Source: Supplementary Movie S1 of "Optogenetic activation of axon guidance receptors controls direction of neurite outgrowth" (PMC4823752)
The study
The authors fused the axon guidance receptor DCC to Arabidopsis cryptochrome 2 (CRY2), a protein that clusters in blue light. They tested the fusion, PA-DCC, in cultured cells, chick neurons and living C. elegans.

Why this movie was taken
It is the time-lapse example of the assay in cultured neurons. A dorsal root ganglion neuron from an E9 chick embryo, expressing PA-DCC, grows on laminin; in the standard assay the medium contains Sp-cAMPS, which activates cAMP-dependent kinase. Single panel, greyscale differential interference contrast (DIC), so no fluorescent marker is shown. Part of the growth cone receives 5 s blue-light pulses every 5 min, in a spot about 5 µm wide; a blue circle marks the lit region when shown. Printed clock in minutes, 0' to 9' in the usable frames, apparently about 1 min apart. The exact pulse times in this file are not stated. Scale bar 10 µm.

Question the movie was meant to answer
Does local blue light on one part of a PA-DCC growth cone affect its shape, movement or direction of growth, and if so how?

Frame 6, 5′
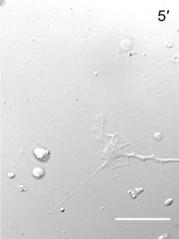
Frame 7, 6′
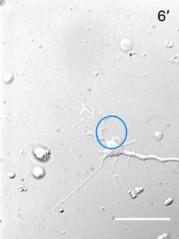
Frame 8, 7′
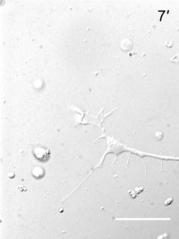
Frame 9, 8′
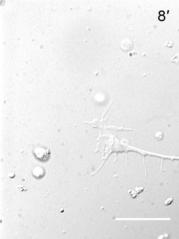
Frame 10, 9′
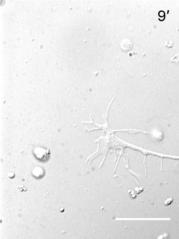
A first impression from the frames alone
A new protrusive hub forms where the light spot was, with processes radiating in several directions. Seen: at 6′ the spot lies mostly over the sparse region between the body and its outer fringe. At 7′ this is a narrow stalk. By 8–9′ a thick node sits close to the former spot, with processes running forward, outward and rearward from it, and a thick column joins it to the shaft. The outer fringe beyond the spot meanwhile draws in. Inference: local PA-DCC clustering may set up a stable actin and adhesion centre rather than push the leading edge outward, so the turn comes from relocating the centre of the growth cone. Against this, branched protrusions already stood near here at 5′.

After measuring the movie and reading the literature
Branching knot near light spot, cause untested
In one filmed nerve growth cone a branching knot became denser near the first blue-light spot about three minutes after the pulse and the axon later ran through it, but that side was already branched before any light and none of the four pulses was followed by an unusual local gain, so the light cannot be named as the cause.

No test of cause is possible here: the material holds one lit chick growth cone with four pulses, no mock-lit or light-insensitive time-lapse, and no label for actin, adhesions or DCC. What can be tested is whether the hub is real, new and tied to the light.

It is real. After the pulse at 6' the lit flank thins to a stalk at 7', broadens at 8', and at 9'-10' shows a node 1-2 µm from the spot centre, with processes in several directions and a column to the shaft. The image is steady to half a pixel, and the node is plain at 10', when the original lamp state returns. A small disc on it reads 2.0-5.6 in six pre-light frames and 7.2-14.3 in the measured frames from 9' to 18'. That favours the first reader: the knot itself thickened, though the disc was chosen afterwards.

It is not a new branching site. Before light the spot was already mostly occupied by cell texture from 1' to 5', with branched process bases, and junction counts near it overlap before and after. Upper-to-lower flank area was 2.2 at 5' and 2.1 at 10'; the strong imbalance came by 15', with loss of the lower flank.

It is not visibly tied to the light. In 0 of 4 pulses did the lit disc gain unusually against mock discs, whereas spot 1 gained at the 94th-99th percentile with no light, 0'->5'. Against my reading, the positions later lit as spots 2 and 3, beside the node, did gain strongly after pulse 1 (99th and 89th). Two of four spots were placed where texture had just risen, the second depending on disc size, so a match between spot and structure is weak evidence.

The two worm movies cannot resolve fine processes. The paper's Fig. 3b shows this cell but skips 8'-9'; it reports turning (n = 16 versus 18 without PA-DCC) and lit-side FAK phosphorylation (n = 5), not a hub. Its PA-DCC(-) example also forms a bush. Netrin-DCC signalling is known to add filopodia within minutes, and DCC can grip a substrate.

I conclude, for this one cell, that an existing branched flank was remodelled and one branch point became the axon path (65%). Whether light stabilised that point remains open.

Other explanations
1. Light seeds an actin/adhesion hub (first reader), about 15%. For: the node disc rose within 3 min and stayed up to 18'; PA-DCC oligomer and pFAK in cell lines last only minutes after light (Fig. 2k,l), so timing is possible; pFAK on the lit side is raised in PA-DCC cones (Fig. 4b, n = 5). Against: 0 of 4 lit discs gained unusually; the largest gains lay off the lit spot and moved with disc size and grid; after 21' processes radiate from about (75-80,105), 2 µm or more from the last spot centre. Actin, adhesion and DCC are unlabelled.

2. Spot placed where structure already was (selection). Compatible with the best explanation. For: 2 of 4 spots sat where texture had just risen (spot at 6': 94th-99th percentile over the preceding interval; spot at 11': 70th-98th depending on disc size); the 16' circle was moved back over the node by eye. Against: spots at 16' and 21' ranked 39th-55th in a check, so selection is not general.

3. Contrast artefact, about 8%. For: lamp/contrast state differs at 6'-9'. Against: node is plain at 10', in the original state, with the highest disc value until then.

4. Light damage then recovery, about 7%. For: thinning at 7'; the paper mentions retraction with longer exposure. Against: thin stages also occur at 3' before light, and net outgrowth continues.

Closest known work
Nearest opened: PMC4823752 (source): the same cell; reports turning toward light and lit-side pFAK, not a hub. PMC4970703 (passages opened): netrin-1 on DCC-bearing rat commissural neurons raises filopodium number and growth cone area within 5 min, and it cites that contact of one filopodium can reorient growth; bath ligand, no local hub. PMC10875621 (passages opened): DCC grips substrate netrin-1 through shootin1a (adhesion clutch); needs tethered netrin, no light. Abstract openings only: PMC4302909, PMC3343084 (UNC-40/DCC and protrusion), PMC11888602 (UNC-6/UNC-40 adhesion then growth). Left as new: only the untested idea that local DCC clustering stabilises a branch point inside the growth cone; seven searches did not surface it.

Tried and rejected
Densest-point tracking jumped between shaft, debris and filopodia with threshold; at 5' it fell 1.0-1.1 µm from the coming spot centre at two thresholds, 5.2 µm at the third, so it is not used. The low-threshold mask of a check also takes in background specks, so occupancy is approximate. Ring frames were excluded from conclusions because of the overlay. Location of the largest gain depends on disc radius and grid: off-spot hotspots 2.6-3.2 µm from the lit spot in a check did not survive in a check. Mock discs overlap and come from one cell, so percentiles are descriptive. The node disc is post hoc. Worm tracking: S2 centroid moved from x 74.3 to 85.6 px, toward the spot, no hub; the S3 mask included axon and is unreliable.

